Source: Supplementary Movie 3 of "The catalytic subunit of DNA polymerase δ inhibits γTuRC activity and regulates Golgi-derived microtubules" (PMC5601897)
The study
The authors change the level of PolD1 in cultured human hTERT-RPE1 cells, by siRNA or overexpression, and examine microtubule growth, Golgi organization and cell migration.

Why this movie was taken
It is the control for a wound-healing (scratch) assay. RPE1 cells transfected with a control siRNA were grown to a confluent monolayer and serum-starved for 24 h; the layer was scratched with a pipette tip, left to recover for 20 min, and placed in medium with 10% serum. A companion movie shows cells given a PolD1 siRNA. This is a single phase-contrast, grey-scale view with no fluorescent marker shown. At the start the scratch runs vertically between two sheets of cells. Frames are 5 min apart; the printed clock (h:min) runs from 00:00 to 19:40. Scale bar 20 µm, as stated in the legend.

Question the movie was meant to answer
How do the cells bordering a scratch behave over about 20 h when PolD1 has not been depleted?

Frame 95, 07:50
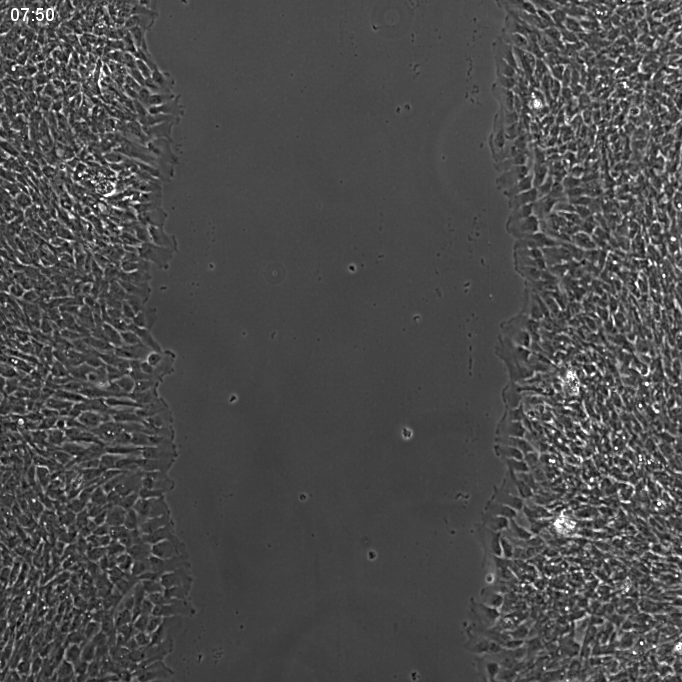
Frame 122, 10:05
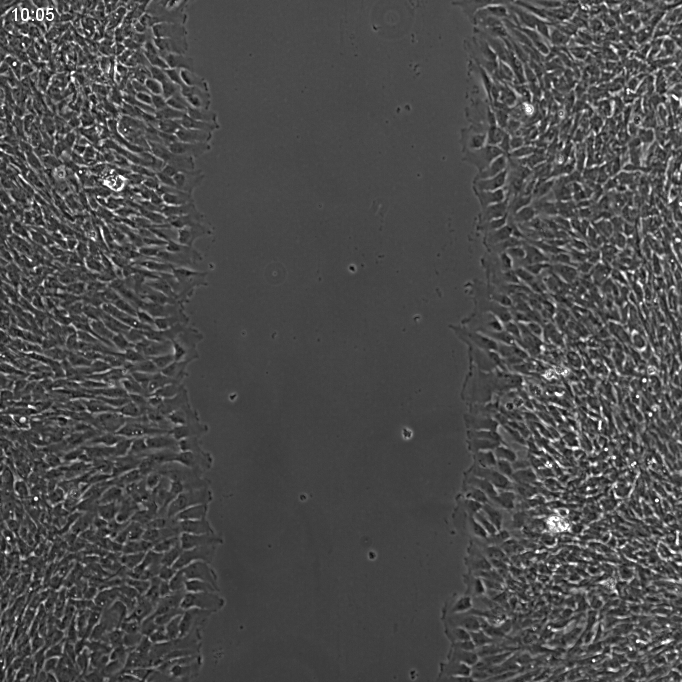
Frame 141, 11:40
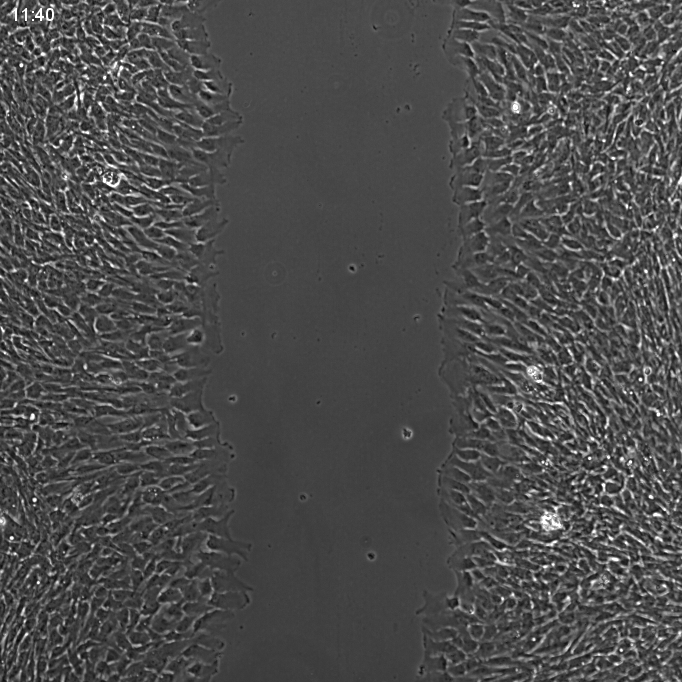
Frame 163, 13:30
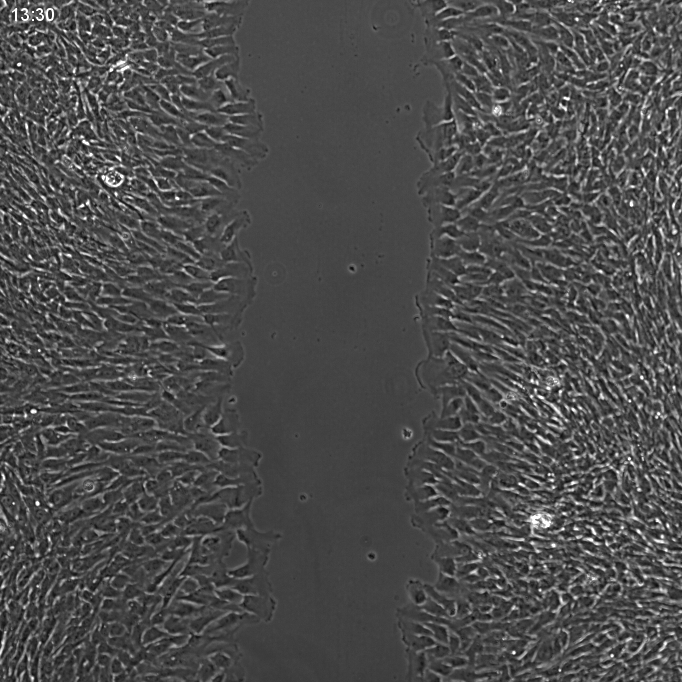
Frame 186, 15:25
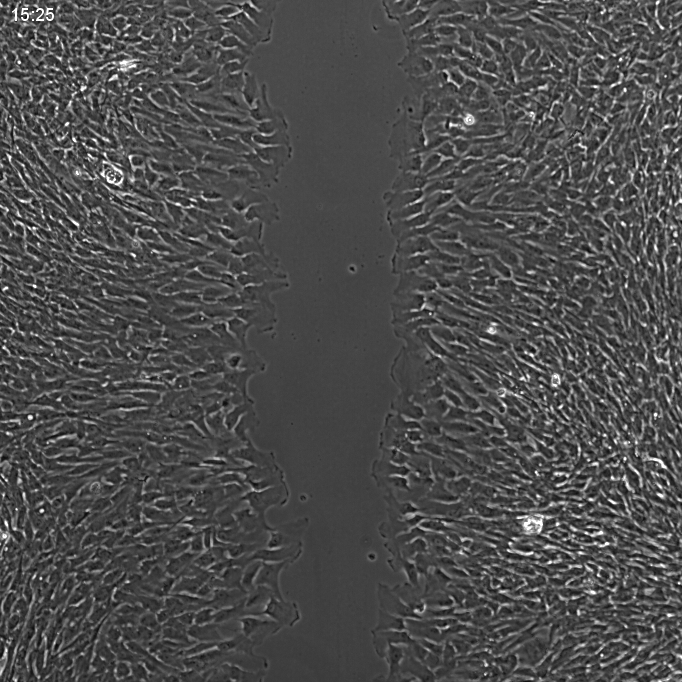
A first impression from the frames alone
The most strongly wound-aligned band ends as one of the last stretches to close, while the initially wound-parallel lower left front advances furthest. Seen: from about 06:10-06:40 a deep band in the middle of the left sheet becomes elongated toward the gap. From about 16:15 the margin in front of that same band is concave and lags, and at 19:05-19:40 one of the residual holes lies there. The lower left margin, backed at the start by cells lying along the wound, has advanced roughly a fifth to a quarter more than the middle left by 15:25 (estimated by eye from the contact sheets). Known: alignment toward a wound is usually read as efficient directed migration. Inference: deep alignment here may report tissue under tensile strain, where leaders pull on followers that supply little material. Cells lying side by side along the wound may give way more easily by widening or sliding. Alignment would then mark resistance rather than speed.

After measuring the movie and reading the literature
Wound-pointing cells do not predict slow closure
One stretch of a healing cell sheet lags and leaves a late hole in front of cells pointing at the wound, but across four wound edges in two movies such alignment did not consistently predict slower closing.

What could not be tested comes first: tension, actin cables and density were not measurable, and there is only one control wound (plus one PolD1-siRNA wound).

The first reader saw that the left-sheet band most turned toward the wound ended as one of the last stretches to close, while the wound-parallel lower left went furthest, and proposed that alignment marks resistance: a stretched sheet whose followers supply little material.

Part is real. A band at y 372-496 is the deepest aligned stretch of the left sheet at frames 81-96. The margin at y 310-434 lags, 128-131 px at 15:25 against 137-175 px elsewhere, and a hole remains there at 19:40.

The contrast does not hold. One of two aligned bands lags, and one of two laggards was aligned early. An upper-left segment advances furthest, and the most wound-parallel band is slow. The fifth-to-a-quarter difference becomes 5% with another reasonable window. The largest of three final holes faces cells not aligned early.

Nor does the general relation. None of 36 tests over four fronts shows significant slowing after alignment, although injected slowing of 1 SD is recovered on four of four fronts (0.5 SD on two). Against my reading: 22 of 36 are negative in sign, all 9 on the main left, where a partial correlation reaches -0.28 (p 0.03, uncorrected). The opposite front of the same wound gives +0.68. Cells just behind the laggards are the slowest at frames 90-140, but deeper followers are ordinary and the speed difference between the two is the smallest of 11 bands, so stretching there looks low, not high.

The likeliest account is ordinary front unevenness, cause unidentified. One laggard was slow by 03:40, but most of the deficit built up while alignment deepened, so order does not decide. Late on, cells at the hole margin turn oblique and near-edge alignment falls from 0.35 to about 0. Across fronts, 15 of 19 late bays are less wound-pointing than their front's median, perhaps partly from geometry. Alignment at the margin is therefore low where the front lags, the reverse of the proposal.

The paper plots total scratch area and shows stills of this movie only. Published work already shows that shape need not report stress and ties follower tension to emerging leaders. Nothing new is established.

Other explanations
1. First reader's: alignment marks tension and poorly supplied followers, so slowing. FOR: the main-left signs and partial r above; lag correlation -0.11 to -0.12 when alignment leads speed by 20-40 frames on that front; cells 20-60 px behind the laggards are the two slowest of 11 at frames 90-140 (0.51, 0.55 px/frame; next 0.56). AGAINST: main right is positive in 7 of 9 tests with partial r +0.68; partial r -0.01 and +0.43 on the PolD1-siRNA fronts. Deeper followers (60-125 px) move at 0.41 and 0.40 px/frame, inside the range of the others (0.23-0.44), and the near-minus-deep speed difference (0.10, 0.15) is the smallest of 11, i.e. least stretching behind the laggards. Force, the decisive test, was not measured. About 8%.
2. Alignment follows fast advance (usual reading). FOR: the largest lag correlation has speed leading on 4 of 4 fronts (0.14, 0.31, 0.34, 0.39; not significance-tested); right-front Q against advance to frame 81, rho 0.68, p 0.02, uncorrected; the faster control sheet is more deeply aligned than the PolD1-siRNA sheet (one movie each). AGAINST: weak on the main left. About 30%, compatible with the best explanation.
3. Initial gap width. FOR: lower-left gap 401-410 px v 423-426 mid. AGAINST: top bands 411-421 px, among the last to close. Partial factor.
4. Wound-parallel cells give way more easily. AGAINST: most parallel band is slow; initial Q v total advance rho between -0.05 and 0.13 on 4 of 4 fronts. About 3%.
5. Opposite front: right front lags at y 0-186, contributing to the largest hole.
6. Initial density: not testable here, so not excluded.

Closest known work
Nearest: PMC11059169 (opened): in confluent MDCK layers shape and contractile-stress axes are often misaligned. Same: alignment is not a readout of tension. Differs: no wound, forces measured. 
PMC6110746 (opened): traction and tension rise in followers behind FUTURE LEADERS. Differs from the proposed sign: follower tension precedes protrusion, not lag.
PMC10482382 (opened): concave MDCK fronts assemble actin cables, convex fronts crawl; a possible account of the late arc, untested here.
PMC4831833 (opened): edge speed of MCF7/MDCK sheets depends on initial geometry; stencils, not scratches.
PMC12527913 (abstract only): curvature-dependent closure modes.
Left as new: nothing established.

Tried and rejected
Drift and repeat checks. The first band-correlation script returned nothing and was rerun. Depths 15-60, 60-140, 15-140 px, three time windows, four fronts, circular-shift nulls. Injected-slowing power check, partial correlations, bay counts. The earlier idea that laggards were slow simply because they were slow at the start or began ahead was narrowed: neither generalises. Contiguous alignment depth is thresholded and noisy. The right-front positive correlations are not claimed as a finding. Density could not be counted reliably in phase contrast.

